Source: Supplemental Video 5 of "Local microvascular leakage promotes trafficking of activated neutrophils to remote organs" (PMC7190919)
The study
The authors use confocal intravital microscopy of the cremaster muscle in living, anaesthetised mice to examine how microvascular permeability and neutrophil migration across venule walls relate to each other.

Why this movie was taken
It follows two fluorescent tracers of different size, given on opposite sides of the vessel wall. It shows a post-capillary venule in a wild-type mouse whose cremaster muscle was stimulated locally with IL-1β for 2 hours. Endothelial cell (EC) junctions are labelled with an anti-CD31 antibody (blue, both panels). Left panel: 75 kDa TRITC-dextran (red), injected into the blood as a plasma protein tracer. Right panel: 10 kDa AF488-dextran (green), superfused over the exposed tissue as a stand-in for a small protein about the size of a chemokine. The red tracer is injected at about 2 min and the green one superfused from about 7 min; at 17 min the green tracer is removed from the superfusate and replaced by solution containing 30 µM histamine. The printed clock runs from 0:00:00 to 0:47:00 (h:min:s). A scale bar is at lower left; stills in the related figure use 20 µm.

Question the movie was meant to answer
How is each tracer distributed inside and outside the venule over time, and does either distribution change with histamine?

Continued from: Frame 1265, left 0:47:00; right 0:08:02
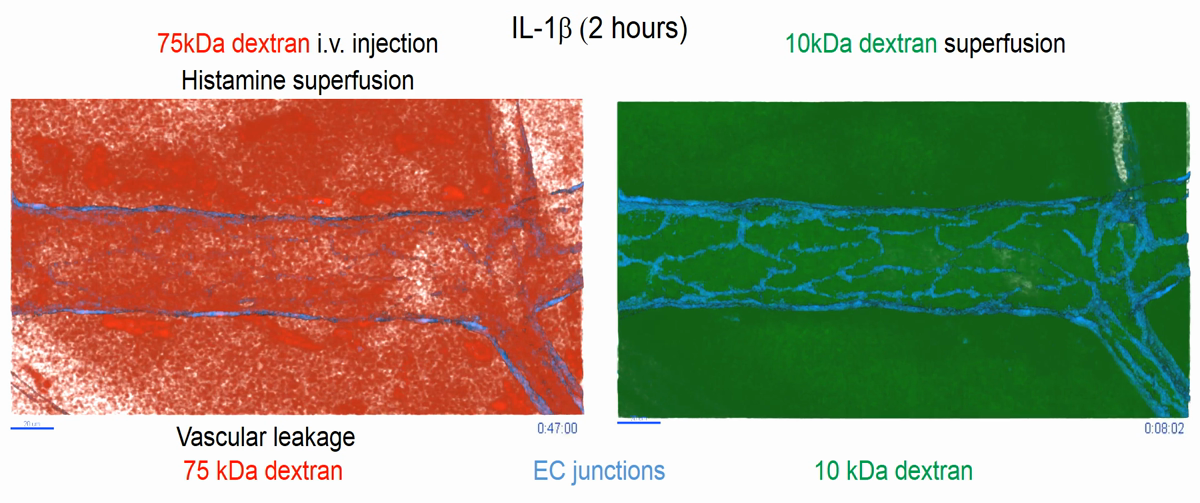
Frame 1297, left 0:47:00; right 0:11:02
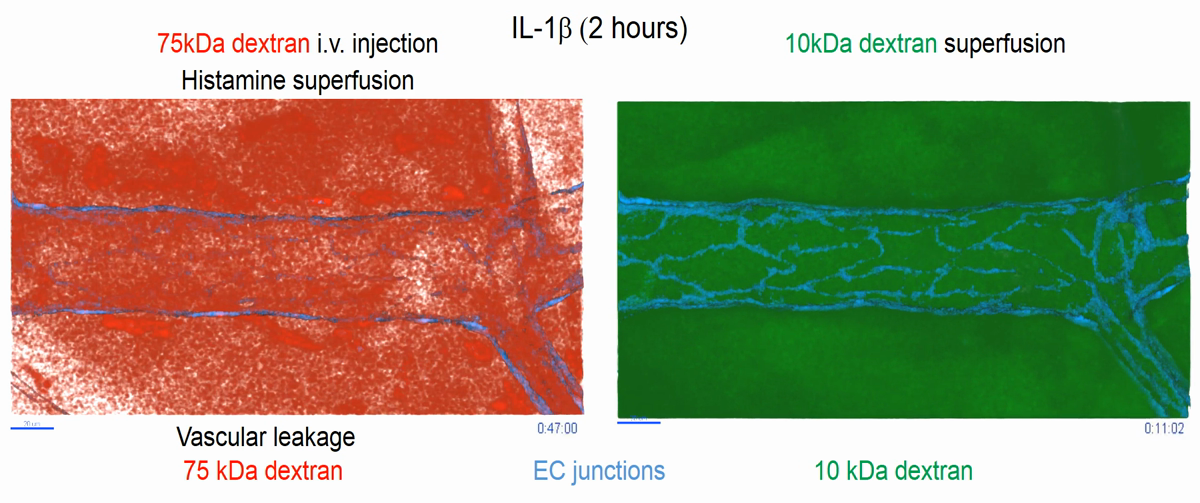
The interstitium keeps loading with 10 kDa dextran, but more slowly as it nears balance with the superfusate. Tissue away from the venule brightens unevenly between 8:02 and 10:45, then barely changes by 11:02. The display therefore still had some range left, so my explanation of the lost wall step as near-saturation was too strong.

The last visible exclusion disappears: the joining vessel's pale lumen shrinks by 9:07 and is almost covered by 11:02, as is the patch near the junction. Some tracer probably crosses the IL-1β-primed endothelium, but signal from tissue above and below the vessels could hide a lumen that flowing blood keeps dilute. The venule still looks slightly dimmer than the brightest tissue, though so does tissue beside its wall, so this is weak evidence of a barrier.

CD31-lined contacts keep their arrangement, with histamine still about six minutes away. Apparent filling here is therefore not a histamine response.

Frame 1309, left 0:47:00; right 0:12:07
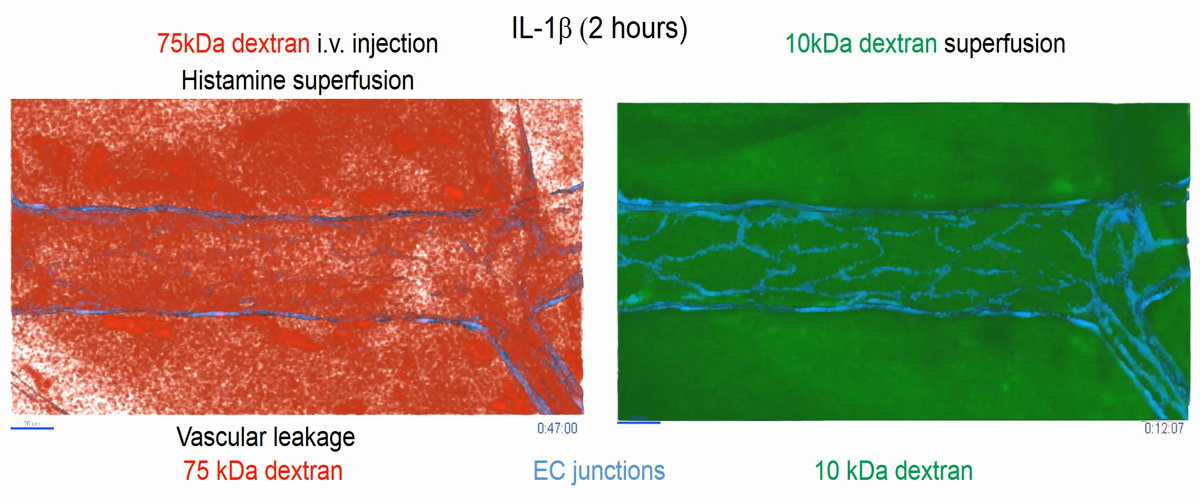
The tissue's 10 kDa signal rises again, by about 7% on both flanks between 11:02 and 12:07, while the evenly covered venule does not change. The venule therefore now looks slightly dimmer than much of the tissue. Continued diffusion in from the superfusate, with flowing blood diluting whatever crosses the wall, would give this difference. It still does not measure the lumen, and CD31 labelling brightens in the same image, so part of the rise is probably a shift in focus or signal level.

A few small brighter spots emerge, mostly in tissue near the vessel junction and on the opposite flank, among faint darker patches. Perivascular macrophages may be starting to concentrate this tracer, as suggested for the 75 kDa dextran, while muscle fibres or cells exclude it elsewhere.

CD31-lined contacts thicken around the converging branches as some links across the venule's face thin or break. Such opposite changes fit a small shift in focus, which could also reveal the spots, better than junctional opening; histamine is still about five minutes away.

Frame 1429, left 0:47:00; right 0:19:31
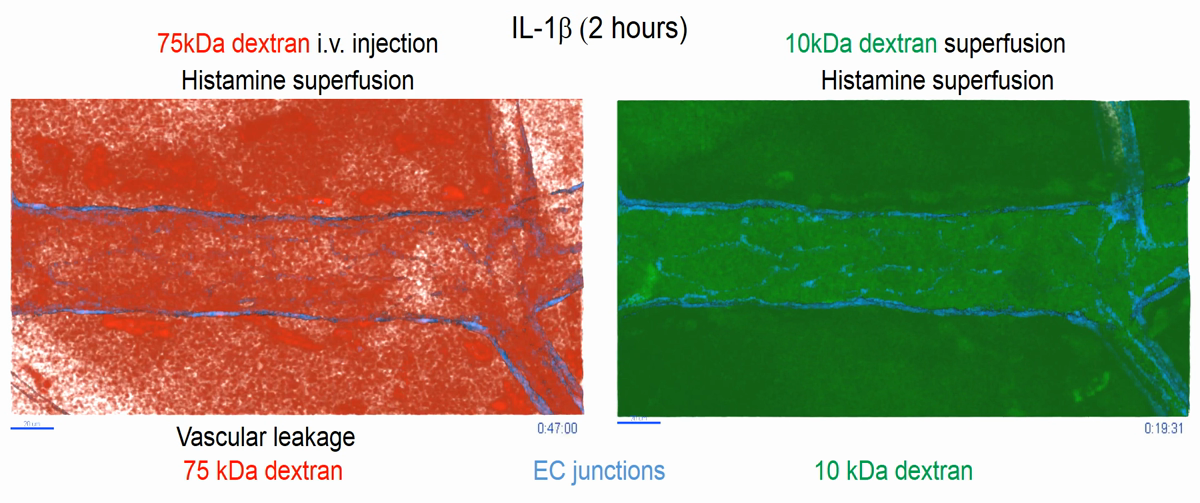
The 10 kDa distribution reverses soon after histamine: the tissue loses tracer while the venule gains signal. The tissue load stays near steady from 12:07, sinking slightly by 18:01. By 19:31 both flanks have dimmed by roughly another 5–10%, luminal signal has risen by about 8%, and signal steps up at the CD31-lined walls. Blood, lymph and fresh superfusate should clear the tissue now that the supply is gone, but washout alone would not favour the lumen. Loosened junctions probably let tracer diffuse inward, and the timing matches the onset of 75 kDa leak.

Luminal brightening alone is not specific to histamine, however. In the image first shown at 16:12, before its stated start, the lumen brightened by about 11% without tissue loss, then returned to its earlier level by 18:01. Plasma dextran looks paler in both of these images, so tracer from upstream or a change in imaging conditions could contribute. What is new at 19:31 is luminal gain together with tissue loss.

Contacts across the venule's face fade, probably masked by luminal tracer: they remain visible in the other panel at that time. The joining vessel's pale lumen reappears, so its earlier apparent filling was mainly overlying tissue signal. Spots beside the wall outlast the haze, supporting macrophage retention.

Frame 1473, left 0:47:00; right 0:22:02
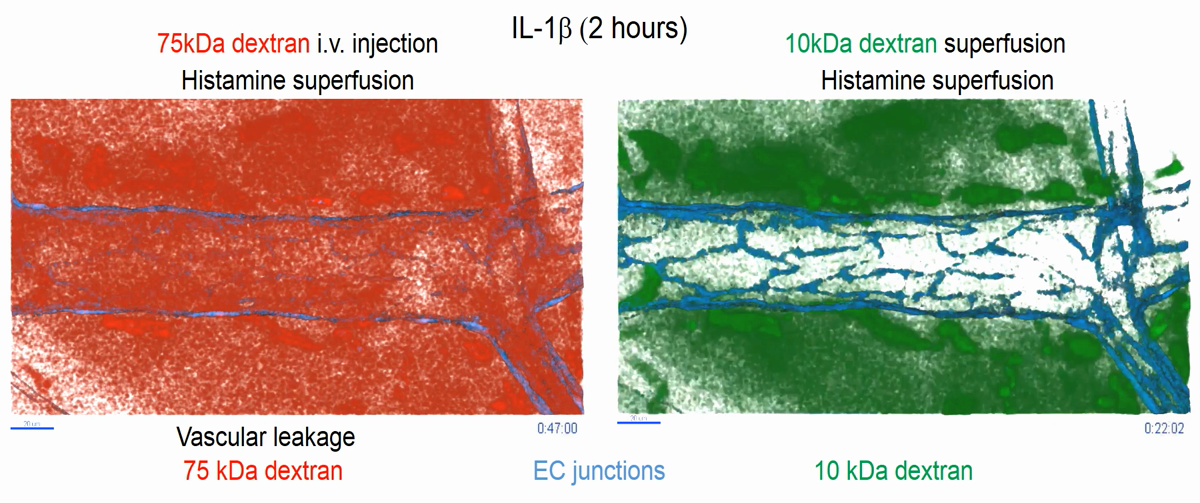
The venule's lumen and much of the tissue lose 10 kDa dextran within about two and a half minutes, with the lumen emptying most completely. This loss falls in the same minutes in which 75 kDa dextran first floods out of the vessels. The luminal brightening was again brief, as expected if tracer entered through loosened junctions and flowing blood carried it off while the tissue supply ran down; a brief shift in signal level would also fade. Clearance may look more abrupt than it was as signal fell below the display threshold. Outward plasma filtration may help wash the tissue beside the joining vessel, where clearing is marked and 75 kDa leak began.

CD31 contacts reappear across the venule's face in the familiar arrangement, showing that their fading at 19:31 was mainly masking, not lasting junction loss. Fine gaps could still exist.

Discrete bodies along the wall and in both flanks keep their tracer. Many match the patches holding 75 kDa dextran in the other panel, including patches present before histamine. This strengthens the case for uptake of both sizes by the same cells, probably perivascular macrophages.

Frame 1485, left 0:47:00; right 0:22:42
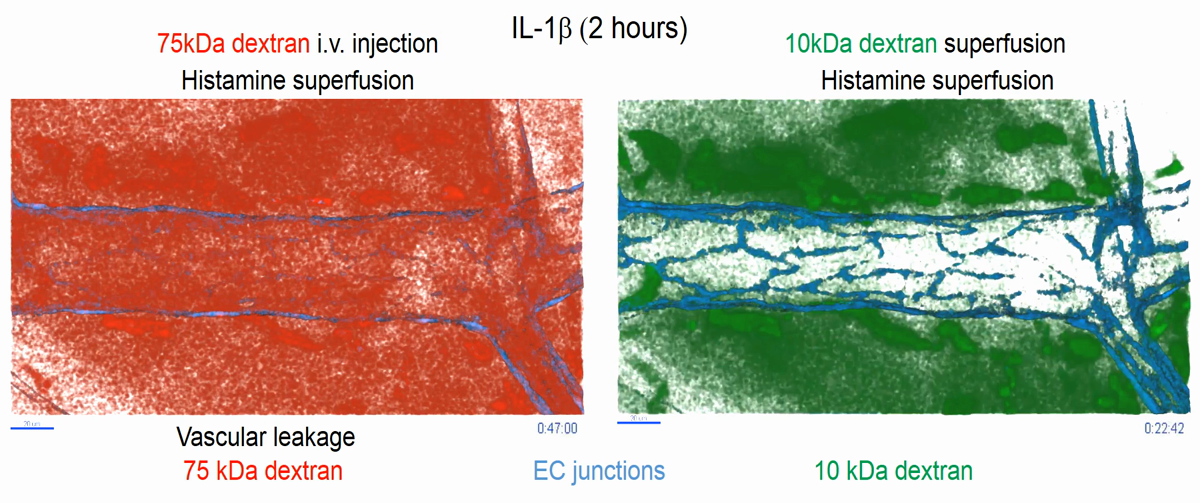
The venule and surrounding tissue show no new response over these 40 seconds. The lumen stays nearly free of 10 kDa dextran, the interstitial haze and tracer-rich bodies keep their pattern, and CD31 contacts do not move. Even the fine grain is unchanged, although flowing blood should alter it, so this is probably one image held as the clock advances. It therefore does not show that clearance has stopped or reached a plateau.

The pale lumen should not be read as a resealed wall: in the same recording, 75 kDa dextran is flooding one flank at this time. Junctions could still be open while blood flow sweeps away the little 10 kDa tracer that enters from a tissue no longer supplied by superfusate. Outward plasma filtration through the same gaps might also oppose its entry, but nothing here tests that.

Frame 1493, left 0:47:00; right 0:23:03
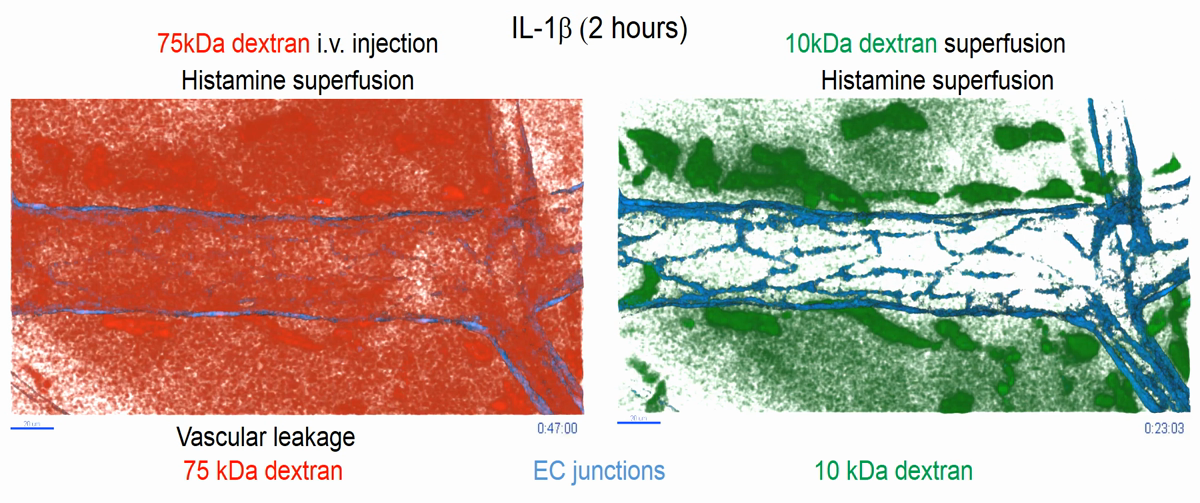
The interstitium keeps losing 10 kDa dextran while cell-like bodies hold on to theirs. By 23:03 the haze has thinned on both flanks, and the lumen's faint remnant is almost gone. With supply stopped, superfusate, blood and lymph should drain free tracer. Over the same minute 75 kDa dextran is spreading into this tissue, so outward plasma flow through histamine-loosened junctions may help flush it. The apparent jump spans about a minute, because the last image was held from 22:02, and haze crossing the display threshold may exaggerate its rate.

The far corner and the pocket beyond the joining vessel, slow to fill, are among the palest areas now. Slow diffusion alone should have made them clear late, so less accessible space or weaker detection there fits better than my suggestion that fibres delay tracer.

Elongated bodies along the wall and others farther out now have crisp edges, further supporting uptake, probably by macrophages. CD31 contacts keep their arrangement, without new gaps.

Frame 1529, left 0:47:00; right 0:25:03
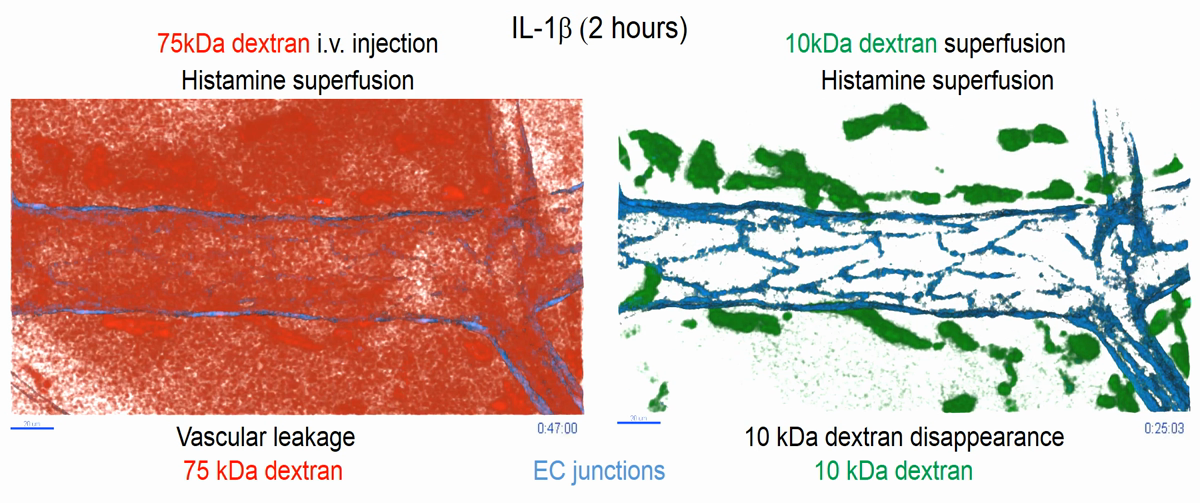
The interstitium loses almost all its free 10 kDa dextran while the cell-like bodies keep theirs. Between 23:43 and 24:13 the haze thins sharply. By 25:03 it is gone from the flank that 75 kDa dextran flooded first, with only sparse specks left on the other. Earlier clearing there fits stronger outward plasma flow through histamine-opened junctions helping superfusate, blood and lymph flush the tissue. That flank also looked somewhat less loaded beforehand, though, so it may simply have reached the display threshold sooner.

The last specks in the lumen, mostly beside the side walls, vanish with the tissue haze, so they were probably overlying tissue signal. With little tracer left outside, an empty lumen can no longer tell open junctions from resealed ones.

The bodies barely move or shrink while free tracer drains around them. This is strong support for internalised dextran in resident cells, probably perivascular macrophages. CD31 contacts keep their arrangement, without new gaps.

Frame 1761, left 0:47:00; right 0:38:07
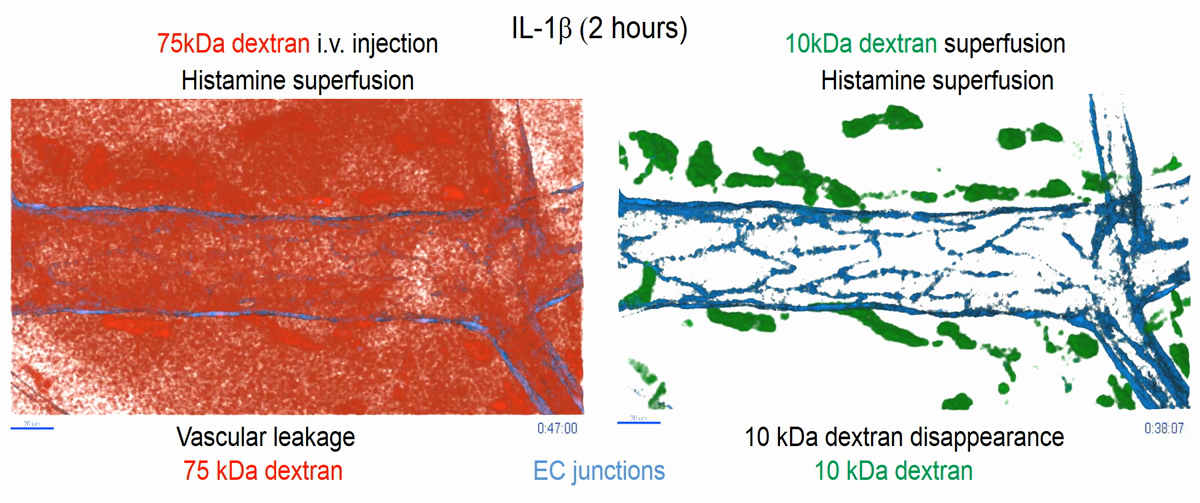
The interstitium finishes clearing its free 10 kDa dextran, then stays clear. The last specks beside the venule are gone by 27:24, and no haze returns to tissue or lumen by 38:07. Tracer with no remaining supply is simply washed out, whereas 75 kDa dextran fills this same tissue over these minutes because plasma keeps delivering it. The opposite distributions therefore partly reflect opposite supplies. How much histamine sped up the small tracer's loss cannot be judged without a washout lacking histamine.

The cell-like bodies hold their positions for 13 minutes, losing their fuzzy margins early and shrinking only by about a tenth to a fifth afterward. Such retention fits endocytosed dextran in resident perivascular macrophages, with slow bleaching or faint signal loss at their edges. One small body away from the wall also carries CD31 signal, perhaps from antibody taken up by the same cell.

The endothelial contacts keep their arrangement, so any junctional opening or resealing happened without visible cell rearrangement.

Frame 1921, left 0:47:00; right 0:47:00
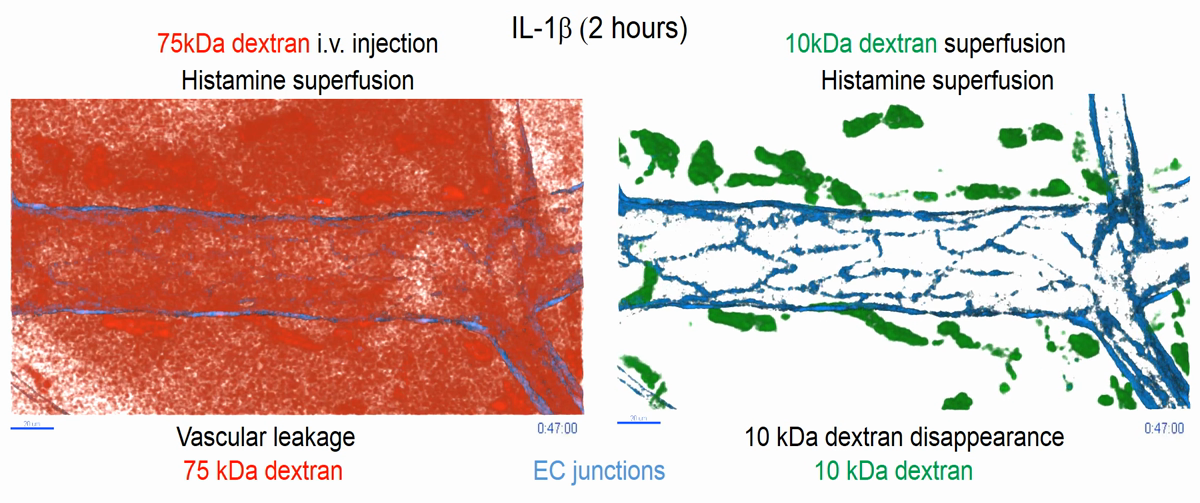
The venule and its surroundings have settled. From 38:07 to 47:00 no 10 kDa haze returns to tissue or lumen, so the free tracer has not been replaced since its supply stopped. Over the same minutes 75 kDa dextran is only beginning to thin in this tissue, later because plasma kept supplying it.

The cell-like bodies keep their places and nearly all their tracer, as expected of dextran held in endosomes or lysosomes of sessile perivascular macrophages, though no macrophage marker confirms this. A sparse cluster beside the joining vessel and a body in the far corner become clearer, but so do the CD31-lined walls of the capillary beside that body. Focal drift is therefore likelier than further uptake.

The CD31-lined contacts keep their arrangement to the end. Histamine was thus followed by outward plasma leak and rapid loss of 10 kDa tracer from the tissue, without visible endothelial rearrangement, fitting small junctional openings. Luminal gain together with tissue loss at 19:31 is the main sign of inward passage, but a similar luminal brightening at 16:12 makes it a weak one; the later empty lumen says nothing about resealing.

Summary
The venule's endothelium separates flowing plasma from tissue, and its junctions regulate macromolecule exchange. The IL-1β-stimulated wall largely held 75 kDa dextran in the lumen from its arrival (about 2 min) until histamine (17 min), apart from small patches outside. Plasma tracer began collecting beside the joining vessel by 19:41, flooded that flank by 22:02, reached both by 23:03, filled most tissue by about 31 min, then faded slightly in tissue and lumen together after about 40 min. H1-driven loosening of VE-cadherin contacts is the likely mechanism, though neither was imaged; in mouse ear, H1 blockade prevents histamine's leak (PMC4497677).

The 10 kDa dextran loaded the tissue by 7:00, with the lumen initially paler; by 8:02 signal also covered the venule, perhaps mostly from overlying tissue. After histamine, tissue dimmed by roughly 5–10% while luminal signal rose by about 8% (19:31). The lumen had largely emptied by 22:02, and free tissue tracer was almost gone by 25:03. Cell-like bodies retained tracer to 47:00. CD31 outlines kept their arrangement, so any openings were probably small.

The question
The movie answers this partly. Matching CD31 detail shows that both panels come from one recording, so the tracers can be compared directly. Histamine is clearly followed by outward plasma leak: 75 kDa dextran is mainly luminal at 18:11, starts to leak by 19:41 and reaches both flanks by 23:03. Over the same minutes the 10 kDa tracer leaves the tissue: signal stands out in the lumen at 19:31, then both clear (22:02–25:03). This suggests inward passage and removal by blood, but does not prove it. A luminal brightening at least as large appeared in the image first shown at 16:12, before histamine's stated start, and was gone by 18:01. Tracer supply also stopped when histamine started, signal already covered the venule by 8:02, and lumen was not separated from overlying tissue. Washout without histamine, optical sections through the lumen and tracer measurements in blood are needed.

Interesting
1. Discrete bodies beside the wall and farther out keep 10 kDa dextran to 47:00. Most of the 75 kDa dextran found outside the vessel before the leak lies within these same bodies, well above chance. Perivascular macrophages probably sample both plasma and tissue molecules. In the study's other venule treated with IL-1β and histamine, similar dextran-bright bodies look distinct from the labelled neutrophils. I am fairly confident of cellular uptake, less of cell identity. Macrophage-reporter mice, endosomal labelling or macrophage depletion would test this.

2. Plasma leak starts near the joining vessel and favours one flank, with a second dense zone at that flank's far end by 22:02. Some venular segments may have weaker junctions or pericyte cover, or respond more to histamine. Uneven leak is clear; its sources are uncertain, because vessels out of view could contribute. VE-cadherin, pericyte and basement-membrane imaging with wider-field leak mapping would help.

3. Tissue 75 kDa signal fades by just under a tenth late (about 40–47 min), but luminal signal fades by a similar fraction, so falling plasma tracer or bleaching may explain it; resealing here is only a guess. In the study's other IL-1β-plus-histamine venule, tissue tracer cleared almost completely within about 40 minutes of histamine while the lumen stayed bright, which makes resealing plausible. A second, differently labelled plasma tracer injected at about 40 min would test whether the wall still leaks.

